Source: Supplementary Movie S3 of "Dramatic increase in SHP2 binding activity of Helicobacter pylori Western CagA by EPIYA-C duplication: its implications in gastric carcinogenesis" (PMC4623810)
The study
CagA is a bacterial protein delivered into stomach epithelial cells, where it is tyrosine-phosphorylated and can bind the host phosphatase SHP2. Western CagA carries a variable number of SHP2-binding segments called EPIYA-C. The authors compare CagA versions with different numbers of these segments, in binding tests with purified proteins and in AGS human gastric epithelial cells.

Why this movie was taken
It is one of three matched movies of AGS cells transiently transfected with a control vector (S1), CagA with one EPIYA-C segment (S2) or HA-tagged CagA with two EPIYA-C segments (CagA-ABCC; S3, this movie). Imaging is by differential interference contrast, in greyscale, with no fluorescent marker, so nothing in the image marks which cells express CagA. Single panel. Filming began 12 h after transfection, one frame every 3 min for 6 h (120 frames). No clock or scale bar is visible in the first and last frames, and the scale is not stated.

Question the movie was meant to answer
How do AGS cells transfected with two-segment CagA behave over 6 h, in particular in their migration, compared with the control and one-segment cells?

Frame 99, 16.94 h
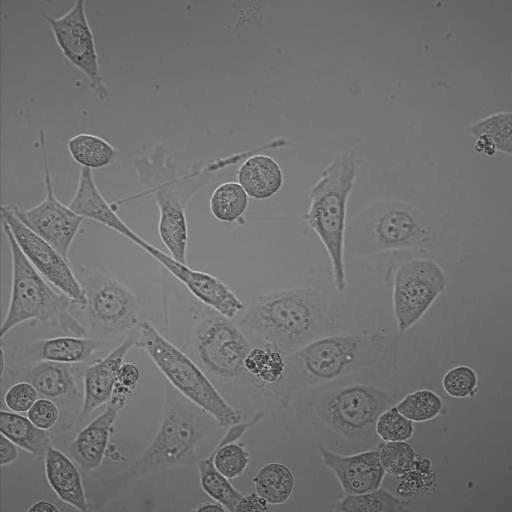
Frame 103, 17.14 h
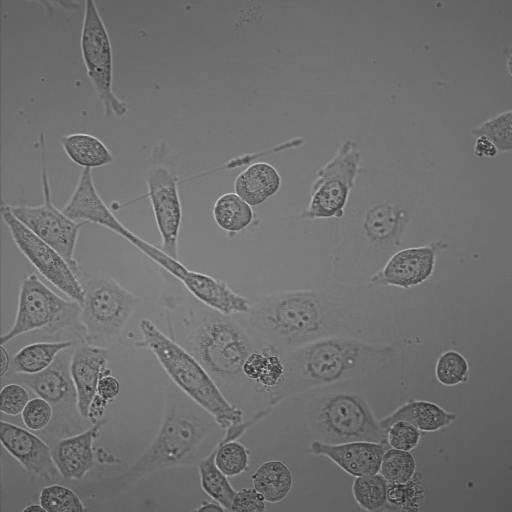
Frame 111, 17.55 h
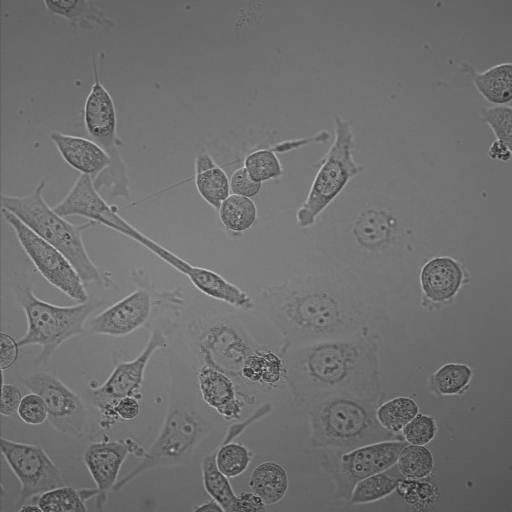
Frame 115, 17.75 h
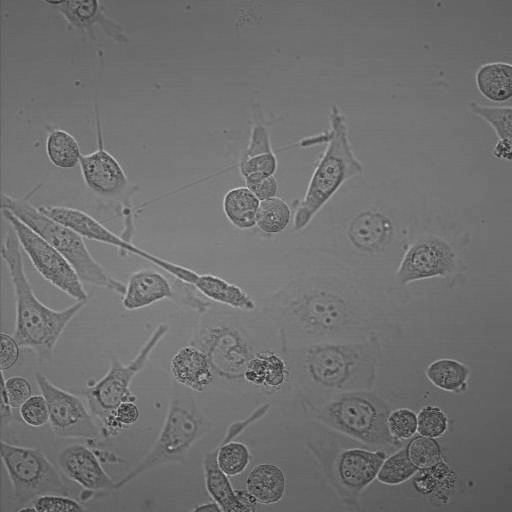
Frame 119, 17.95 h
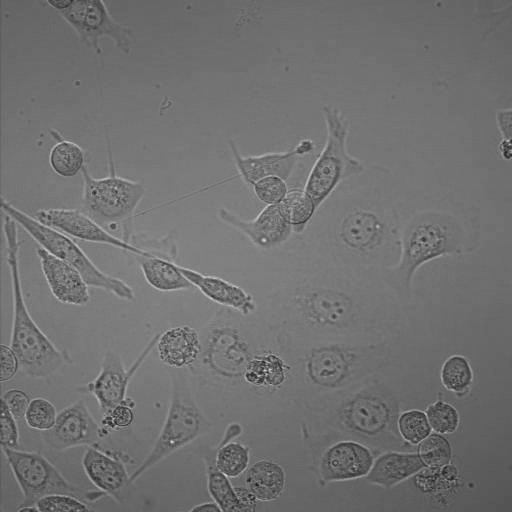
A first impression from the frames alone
Margins of some spindle cells become rough and beaded before whole-cell collapse. Seen: the large elongated cell has smooth edges at 17.14 h and a crenellated, granular outline at 17.45 h while still full length. It is a blebbing compact body by 17.55 h. The left-hand spindle shows similar serrated edges from about 17.45 to 17.80 h and is a compact granular body by 17.95 h. The lower end of the long cell grows spiky late on but has not collapsed. Inference: this subset may not be simple rupture of a strained tail. A cell-wide cortical change, such as raised myosin activity, early apoptosis or fluid loss, could come first and cause the detachment. That would separate two kinds of release pooled in the notes: smooth recoil with respreading, and rough-edged collapse with blebbing.

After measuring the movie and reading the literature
Rough edges seen before one stretched cell collapsed
In one of two stretched stomach cells that collapsed, the outline turned beaded a few minutes before the cell pulled in, but other cells with beaded edges, including one in the control movie, stayed stretched, so beading alone does not foretell collapse.

The movie shows stomach cells from a culture transfected with two-segment CagA. The first reader saw some spindles become rough-edged before collapsing. The tests that would give the cause (markers of cell death and myosin, inhibitors, longer filming) cannot be run here, so the mechanism is untested. The test that could be run, whether rough edges occur without collapse, came out partly against the idea.

Two of the spindles named collapse, and one of the two shows a clear onset. The large spindle keeps smooth flanks to about frame 106, is beaded at full length at frames 107 to 109, and is a granular body at frame 110. Rim modulation climbs from 0.08 to 0.12 and then reaches 0.16. No repeat, drift or sharpness jump explains it. The left spindle collapses at frames 117 to 120, but had been serrated for close to an hour with no step. The long cell is spiky at its lower end for over an hour without collapsing, and its upper end beads just after retracting, the reverse order.

Several measurements weaken the finding. Edge-position roughness in the best case, 0.15 pixel, is matched by cells that later recoil smoothly or shorten slowly. Its width before collapse is only what it had been an hour earlier. In the control movie one beaded spindle has equal rim modulation and stays elongated for six hours, and two cells that bleb for about two hours spread again. In the one-segment movie one rough flat cell fragments and its rough neighbour survives; the one spindle followed there shortens without beaded collapse. The exact event was found in neither other movie.

Smooth recoil with respreading is also seen in the main movie, but two collapses do not make a second class. My preferred reading is ordinary cortical blebbing and contraction as adhesion fails, in line with PMC10165398. Early apoptosis is a serious rival (PMC12528690): neither collapsed body respreads, though they are followed for only about 30 and 6 minutes, and the better-followed one does not resemble the clear death at frames 37 to 41.

Fig. 3c shows this experiment only at two-hour steps. The text mentions motility, and possible toxicity, but not these events. What remains new is the timing in one cell, whose CagA expression is unknown. More collapses, scored blind with a caspase marker, would settle it.

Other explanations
1. Early apoptosis of A and B, about 33%. For: neither respreads before the film ends; apoptotic ROCK1 contraction drives blebbing and detachment (PMC12528690); one rough S2 cell fragments. Against: a clear death in this movie goes from a smooth round cell at f37 to large refractile blebs at f39-41, whereas A keeps fine granules and an apparent nucleus to about f118; blebbing in two control cells was reversible. Not excluded.
2. Beading merely follows mechanical slippage, about 5%. For: C's upper end beads after retraction. Against for A: length looks intact at f107-109, though 3-min sampling and the hidden attachment state limit this.
3. Focus, compression or drift artefact, about 3%: no global change, and neighbouring cells look unchanged.
4. CagA-specific or osmotic effect, about 4%: no expression marker, one field per condition, and a beaded spindle exists in the control.

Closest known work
Nearest, opened: PMC10165398. HeLa; partial loss of adhesion triggers ROCK/myosin cortical remodelling, further detachment and rounding. Same: detachment coupled to cortical contraction. Differs: enzyme-induced, HeLa, conditions chosen to avoid blebbing.
PMC12528690, opened: apoptotic adherent cells; ROCK1 drives contraction, blebbing and retraction. Differs: induced apoptosis with annexin; retraction can precede blebbing.
PMC3061873, opened: CagA activates myosin light chain in Drosophila epithelium, and notes contested evidence since blocking myosin increased CagA elongation. Differs: no spindle collapse. It cites Bourzac et al. 2007 on a retraction defect in AGS cells (not opened).
PMC8777890, search abstract only: AGS scattering by CagA versus VacA apoptosis.
Left as new: only the timing, beading 1-3 frames before collapse, in one spindle of a CagA-transfected culture whose own CagA expression is unknown.

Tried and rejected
Threshold segmentation merged touching cells. A first edge tracer jumped to neighbouring edges in B, C, R1 and R2; a second with a smooth prior was used, still contaminated for B at f99-104 and parts of C. Position roughness did not separate A from smooth-recoil cells and is not relied on. Narrowing of A as proof of contraction was dropped, because A was equally narrow at f86. Not done: blind scoring of every release, so no rate for all recoils is given. Literature searches found no direct match.

